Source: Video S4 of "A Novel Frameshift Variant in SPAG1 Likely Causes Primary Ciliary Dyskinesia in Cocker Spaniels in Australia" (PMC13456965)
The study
The authors investigate three female Cocker Spaniel littermates with chronic rhinitis/bronchitis from day three of life. They examine the dogs' respiratory cilia by high-speed video microscopy and electron microscopy, and sequence the genomes of the family to look for a genetic cause.

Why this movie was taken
It is one of four videos of ciliary activity, apparently matching the four panels of Figure S2: a normal reference (A) and affected dogs 80439 (B), 80440 (C) and 80445 (D). By that order this should be dog 80445, but the caption gives only a file name, so the identity is not certain. The sample is bronchial or nasal mucosal cells; which of the two is not stated. Single greyscale panel inside a black border, with no fluorescent marker or colour code mentioned. Scale bar 10 µm. There are 151 frames; no clock is printed and the recording frame rate and playback speed are not stated, so beat frequency cannot be read directly from frame numbers.

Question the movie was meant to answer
Do the cilia on these cells move, and if so, where, how and how regularly?

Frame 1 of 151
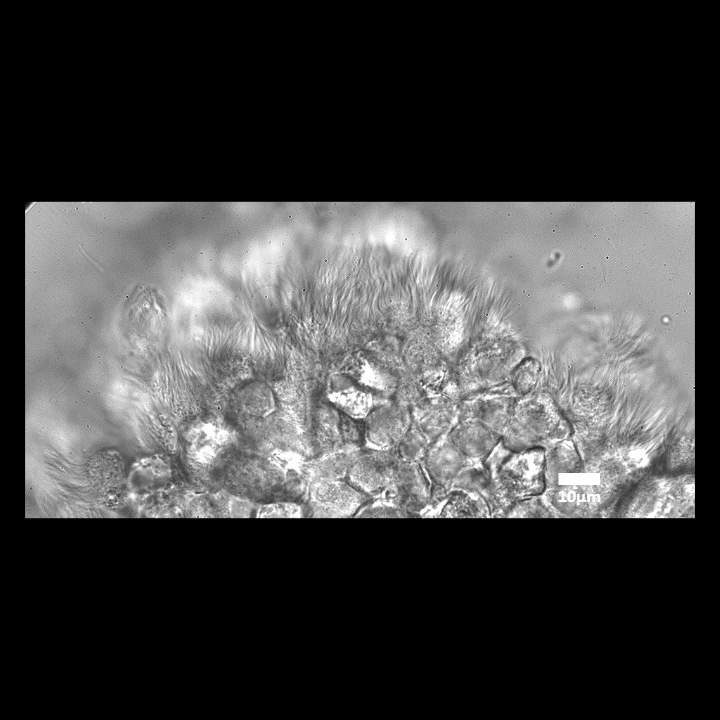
This is a clump of airway epithelium taken from the nose or bronchi, with multiciliated cells around its rim and polygonal and rounded cell bodies packed behind them. In healthy airways, each such cell carries a couple of hundred motile cilia, built on a 9+2 microtubule axoneme. Dynein arms anchored on the outer doublets use ATP to slide neighbouring doublets, while nexin links, radial spokes and the central pair turn that sliding into a planar bend: a fast, stiff effective stroke and a curled recovery stroke. Slightly offset timing between cilia makes metachronal waves that carry mucus. Chronic rhinitis and bronchitis from day three of life suggest failed clearance, so the movie tests whether this motor machinery works.

The cells have clearly built cilia: a dense fringe covers the exposed rim, which argues against a gross failure to form them here. Most cilia stand fairly upright and extended, with neighbours roughly parallel, although some lean together into tapering bundles on the close-up cells. Such a posture could belong to immotile cilia, but also to one instant of a beat, and the overlapping cell layers obscure individual shafts. Whether they move, and with what waveform, must come from later frames.

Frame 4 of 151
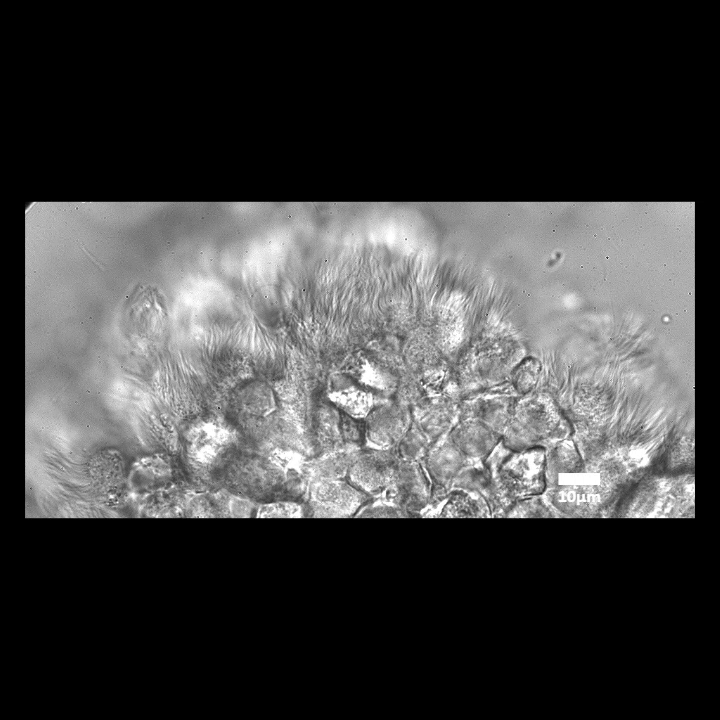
Most cilia hold their positions over these four frames: the tapering bundle where two ciliary tufts lean together keeps its shape and lean, and the tall fringe along the top of the clump shows no bend travelling through it. The exception is one tuft on the left flank, whose shafts rearrange very slightly, by about 0.1 µm, while the cell bodies stay put. No tuft makes a visible sweep.

For most of the rim this fits axonemes whose dyneins are not producing productive sliding, but it does not yet prove it. Healthy mammalian airway cilia beat at roughly 10 Hz or more, so at a high-speed recording rate three frame steps could cover only a small fraction of one cycle. Against that, cilia beating out of phase should leave at least some in the fast effective stroke, and none stands out. A longer stretch is needed to separate true immotility from slow or low-amplitude beating.

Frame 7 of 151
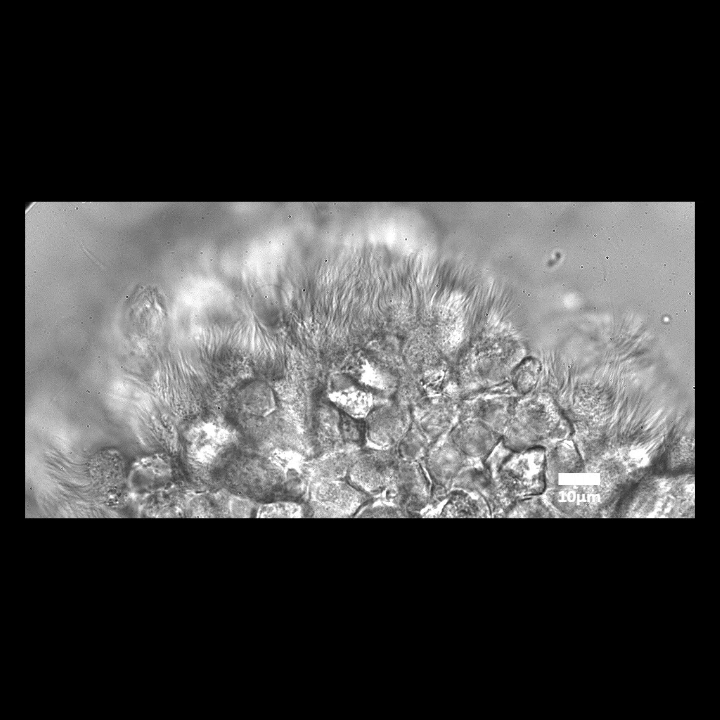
The cilia still show no full beat: over three more frames the converging bundle keeps its tips together at the same point and the tall fringe on top of the clump carries no travelling bend. The left-flank tuft goes on rearranging by about 0.1 µm, more than the cell bodies beside it, so it is creeping while its neighbours rest.

The fluid gives a weak second hint. The small bodies lying just off the ciliated rim stay where they were, whereas actively beating tufts usually stir nearby particles. Some of these may be stuck to the glass, so they cannot carry much weight.

The bundle's shared tip could be cilia held together by mucus, or simply passive shafts leaning on one another. Stillness across most cells favours a fault common to their axonemes over local damage to one cell, but the creeping tuft warns that the loss of motion may not be complete, and six frame steps may still be only part of one beat cycle.

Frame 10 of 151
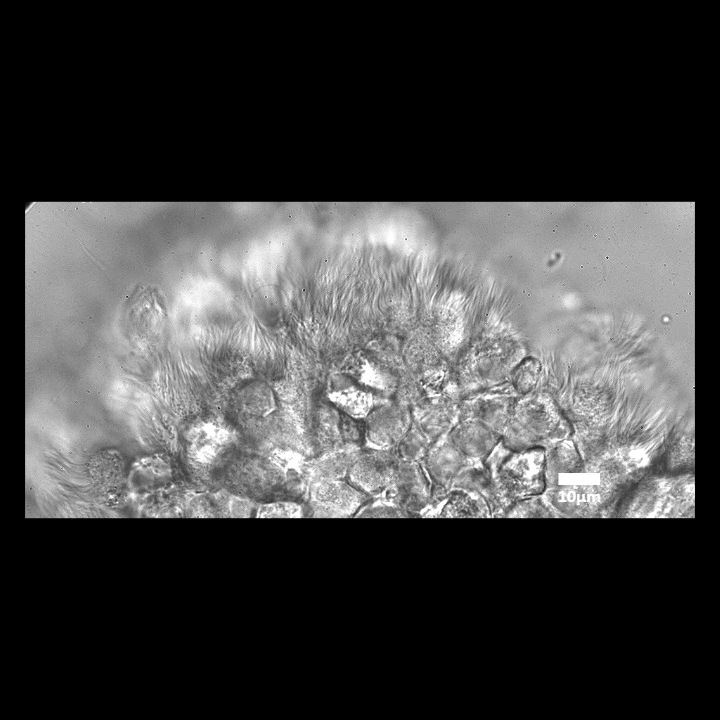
Most cilia remain still, with the tapering bundle, the top fringe and the right flank changing no more than the cell bodies, which have no motor driving them. The left-flank tuft and the tuft above the rounded, faceted cell do change slightly more than the bodies, by about 0.1 µm over three frames. That is far below a stroke, but it marks these two cells out from the rest.

Such a mixture would be informative. In people with primary ciliary dyskinesia, static cilia and uncoordinated twitching cilia often occur together in one sample, and movement is least when outer dynein arms, or both arms, are missing (PMC3934921). Central-pair, radial-spoke or nexin-link defects more often leave a stiff, rotating or poorly coordinated beat. The near-absence of movement leans toward the dynein group, but that is a guess that electron microscopy would have to test.

Dying, chilled or ATP-depleted cells would also stop beating. The cell outlines here look mostly intact, but that does not prove the cells are alive.

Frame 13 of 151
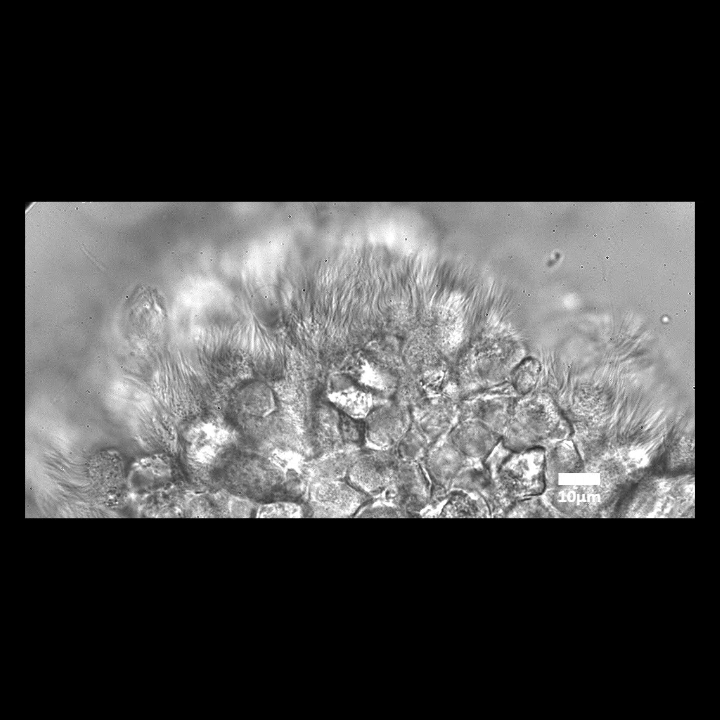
Most cilia again show no beat: the converging bundle keeps its tips together, the tall fringe stays in register, and the cells beneath hold their outlines. The left-flank tuft has by now crept by up to about half a micrometre since the start and has visibly regrouped its shafts, and the tuft above the faceted cell is beginning to do the same. No effective or recovery stroke has been completed anywhere.

The twelve frame steps so far would span about one full cycle of a 10 Hz beat if the camera ran near 120 frames per second, but only about a quarter of one at 500. In the study's presumed normal recording a stroke recurs about every 70 to 75 frames, and twelve frames already displace the whole fringe plainly. If the rate is the same here, the stillness of most tufts is real, but a slow or intermittent beat is not yet excluded.

If these cells are alive, the likely consequence in the airway is that mucus would be propelled poorly or not at all, leaving cough and airflow to clear it. That would fit the early rhinitis and bronchitis, though no mucus transport is tested here.

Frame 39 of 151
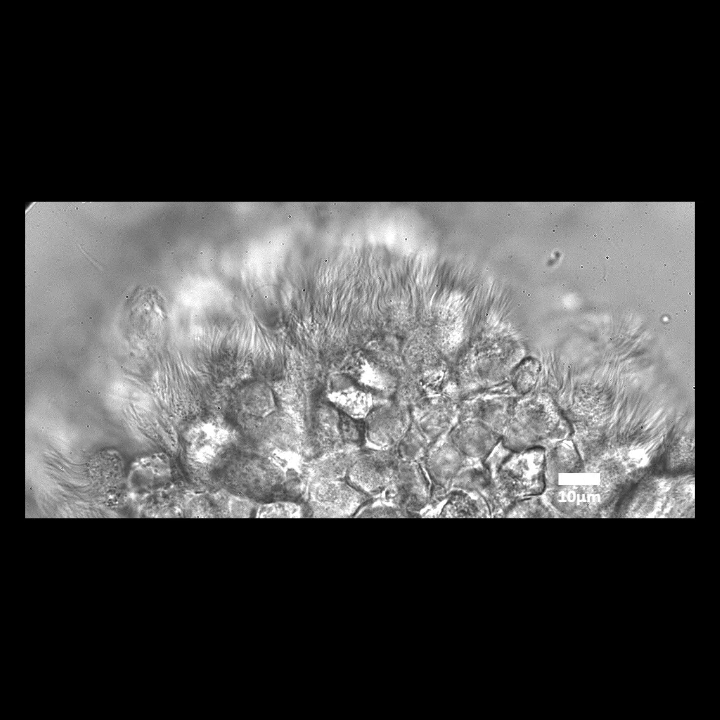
Two ciliary tufts are now moving slowly while their neighbours stay at rest. On the left flank the outer shafts swing toward the crown of the clump from about frame 26, changing their lean by some 20° by frame 39 and shifting by up to about 2 µm. In the tuft above the faceted cell, shafts beside the bundle and to its left lean away toward the left flank from about frame 20. The bundle itself, the tall top fringe and the right flank carry no bend, and the bodies in the fluid show no stream.

The motion stops sharply at the edges of these tufts, the cell bodies beneath are not displaced, and the two tufts do not move alike. Fluid drag or a tilting clump should carry neighbours along, so weak dynein-driven bending is the likeliest cause, though not proved.

In the study's presumed normal recording a whole stroke takes about 70 to 75 frames and the entire fringe takes part. Here a few cells bend, slowly and out of step. Some dynein arms probably still work in these axonemes, and cells that can bend their cilia cannot have lost all their ATP.

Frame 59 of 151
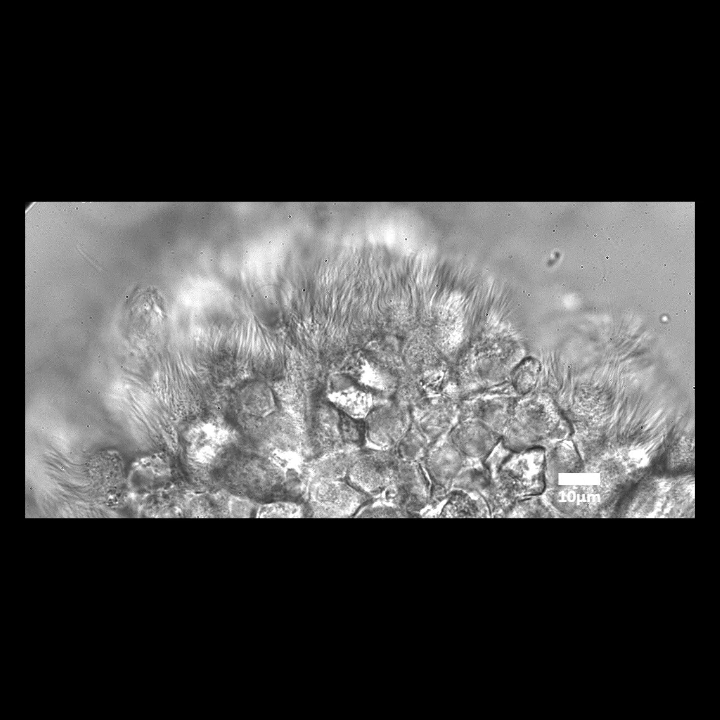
The left-flank tuft continues its slow swing and then settles. Its outer shafts travel up to nearly 2 µm further toward the crown, slowing as they go, while their lean relaxes by about 10° from its extreme near frame 39. The tuft above the faceted cell leans a little further toward the left flank, by about half a micrometre, and has nearly stopped by frame 59. The converging bundle keeps its shared tip, and the top fringe and right flank neither sweep nor pass a bend along.

A bend that develops over some 15 frames and relaxes over the next 20 to 30 has the shape of one weak stroke, without the fast effective phase of a healthy beat. It is not passed to the neighbouring tufts, so there is no metachronal wave and probably little net push on mucus.

The 58 frame steps since the start would cover a full 10 Hz cycle at recording rates up to about 580 frames per second, so the resting majority are unlikely to be beating normally unseen. Patchy residual bending beside static cilia fits a partial loss of dynein force better than cells that are simply dead, but the movie does not identify the missing part.

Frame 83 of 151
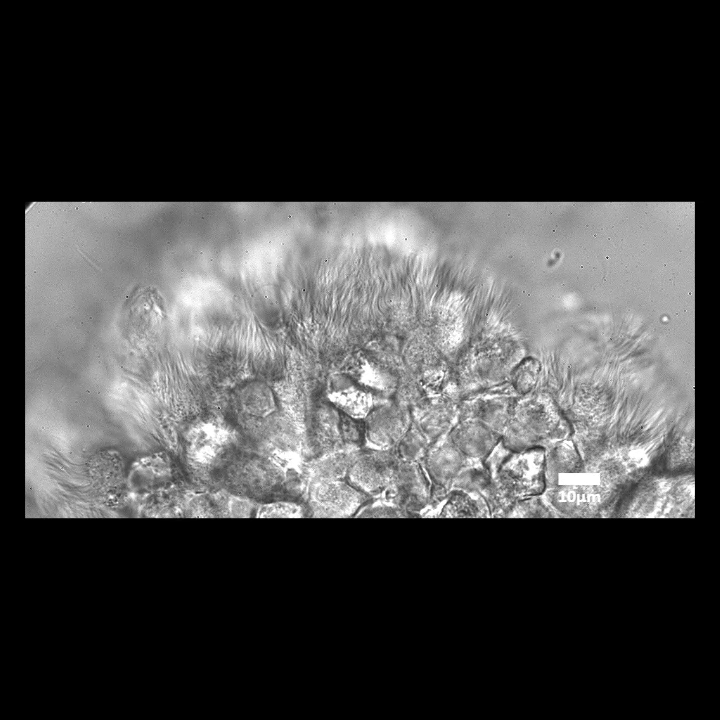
The two active tufts are at their quietest since they began to move, and the rest of the rim is still at rest. The tuft above the faceted cell holds the lean it has reached, and the outer shafts of the left-flank tuft drift only slightly. From about frame 75, however, the inner shafts of that tuft, next to its cell, begin to stir, so activity passes to a different part of the same tuft after a pause. The bundle and the tall fringe stay in register.

A pause of this kind argues against one steady current pushing the tuft, and suggests intermittent bending by different cilia of one cell. The stillness of the other tufts holds between successive frames as well as across the whole interval, so a fast beat that happens to be caught at the same phase each time is a poor explanation for them.

The cell bodies neither swell nor bleb over this stretch, so there is no sign of cells actively breaking down as we watch. Most axonemes here are still failing to convert dynein activity into a beat, but the failure is uneven rather than total.

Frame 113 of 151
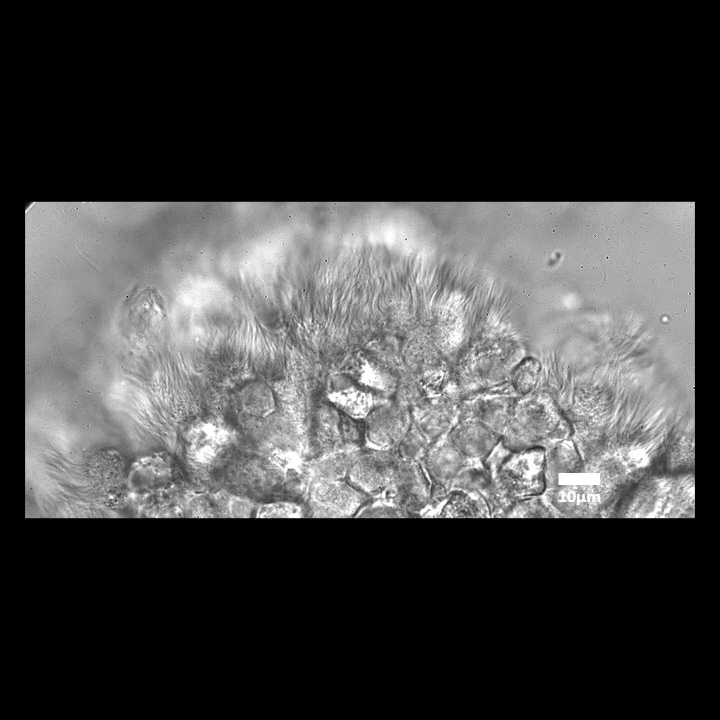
The left-flank tuft moves a second time. Its inner shafts lift outward from the cell between about frames 80 and 105, and some then swing 1–2 µm toward the crown by about frame 115. The tuft above the faceted cell moves little, although a few of its shafts start to come back from their lean near frame 100. The fan of shafts forming the bundle keeps its grouping, and the tall fringe is upright with no bend travelling along it.

This second episode involves other shafts than the first and follows it after about 60 frames, so it is recurrent activity but not an established rhythm. Cilia on one cell that bend at different times suggest that the coupling which normally keeps neighbours in step is not effective, probably because each bend is too slow and small to entrain the next cilium through the fluid.

The 112 frame steps since the start would hold a full 10 Hz cycle at any recording rate up to about 1,100 frames per second, so slow sampling is hardly a way out for the static majority. A shared dynein-arm or assembly defect that leaves some residual force remains the likely reading, and it would leave mucus with little ciliary transport.

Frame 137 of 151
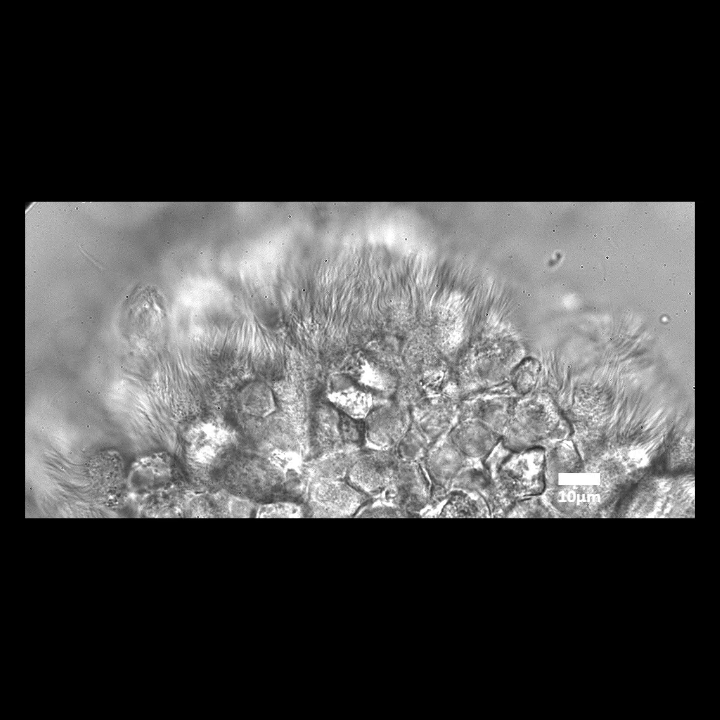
The left-flank tuft has settled again, while the tuft above the rounded, faceted cell is now moving back. Its shafts return toward the upright lean they had at the start, by up to about half a micrometre in this interval, reversing the lean they took up between frames 20 and 59. The bundle keeps its fan, the tall fringe stays upright, and the cell bodies hold their shape.

This tuft therefore bends one way and later comes back, but needs most of the recording to do it. In the study's presumed normal recording about one and a half to two strokes would fit into the same number of frames, if the rates match. The excursion is also small: a healthy airway cilium, roughly 6 µm long, swings its tip through several micrometres.

So slow a bend and return, with no fast effective phase, would probably propel little mucus. It does argue that these cells were not dead or fully out of ATP when recorded, and it leaves a partial failure of dynein-driven sliding as the best inference, still to be tested by electron microscopy.

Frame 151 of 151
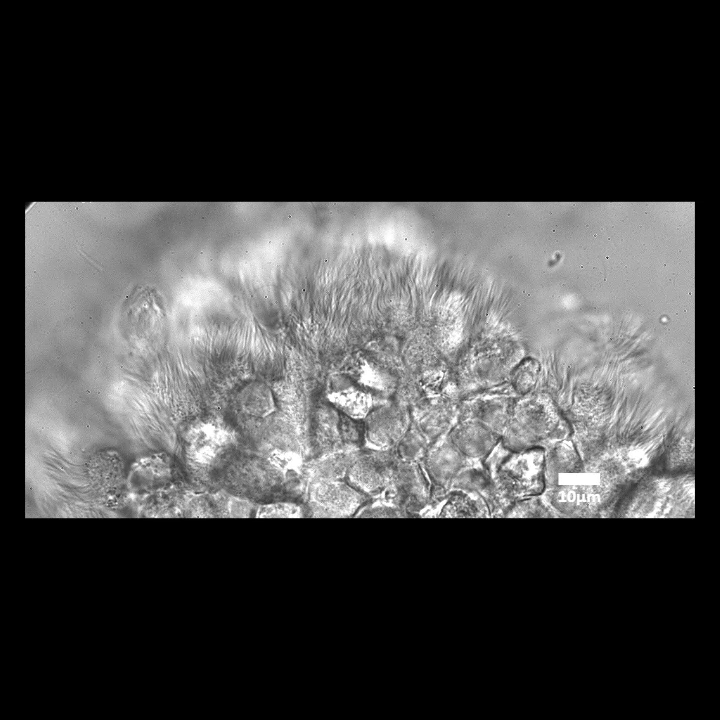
Most cilia end the recording as they began, without a beat, but two tufts on the left side do not. The outermost shafts of the tuft above the faceted cell swing back toward their starting posture by roughly 2–3 µm in these last frames, and the outer shafts of the left-flank tuft shift a little again. The bundle, the top fringe and the right flank stay in place, without a stroke or travelling wave. The movie's answer is therefore that these cells have built abundant cilia, that most are static, and that a few cells keep a slow, weak and uncoordinated bending with no regular frequency to measure.

One refinement: the top fringe is about 16 µm deep, more than the roughly 6 µm of a typical airway cilium, so it is probably several overlapping rows seen obliquely, where a small flicker could hide.

Static cilia beside weakly twitching ones are a known pattern in primary ciliary dyskinesia, with least movement when outer arms or both arms are lost (PMC3934921). A shared dynein-arm or assembly defect remains the likeliest cause, but the movement alone cannot name the gene; electron microscopy and a control handled identically would be the tests.

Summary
Airway multiciliated cells move mucus when axonemal dyneins slide the doublets and the axoneme turns that sliding into coordinated bends. These cells have built abundant, extended cilia, but from frame 1 to 151 most of the rim, including the tall fringe and the right flank, shows no effective and recovery stroke and no metachronal wave.

Two tufts on the left side are exceptions. On the left flank the outer shafts swing toward the crown of the clump, changing lean by about 20° between frames 26 and 39, and settle by about frame 65. After a pause, inner shafts of the same tuft move from about frame 75 to 115. The tuft above the rounded, faceted cell leans toward the left flank between about frames 20 and 59 and comes back from about frame 100 to the end. Their neighbours and the cell bodies beneath stay in place.

This is slow, weak, uncoordinated bending in a few cells among static ones. A shared dynein-arm or assembly defect that leaves some residual force is the likely inference, and ciliary mucus transport would probably be minimal.

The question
Do they move? Most do not; a few tufts do. Where? Mainly the left-flank tuft and the one above the faceted cell, with fainter, slow contrast changes in a few other cell-sized patches. How? By bends of up to a few micrometres that take tens of frames and lack a fast effective phase. How regularly? One tuft shows two episodes in different shafts and the other a single lean and return, so there is no beat frequency to read. The whole clump and a bead in the fluid also shake together by about 0.3 µm; that is vibration, not beating.

In the study's presumed normal recording the entire fringe takes part and the stroke recurs about every 70 to 75 frames. The unknown frame rates prevent a comparison in seconds. The dog's identity and the genetic cause cannot be read from the movie.

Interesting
1. The moving tufts have sharp borders and different timing, and they reverse. That favours weak dynein-driven bending over drag or a tilting clump, with moderate confidence, and argues against a clump that is dead or wholly out of ATP. Static beside twitching cilia is common in primary ciliary dyskinesia (PMC3934921). One of the other presumed littermate recordings also has moving patches among still cells, and in the other the in-focus rim is static. Tracking cilia against beads, then adding ATP to permeabilised cells, would test the cause.

2. Neighbouring cilia lie roughly parallel although most do not beat. Cell polarity may orient them without sustained beating, but packing or flow could also comb them. My confidence is low, because shaft lean does not show basal-body direction. Basal-foot orientation by electron microscopy, compared with a healthy dog, would test it.

3. The top fringe is about 16 µm deep, more than a typical cilium. Overlapping rows are likeliest; abnormally long cilia are possible, with low confidence. Measuring isolated cells stained for acetylated tubulin would separate these.

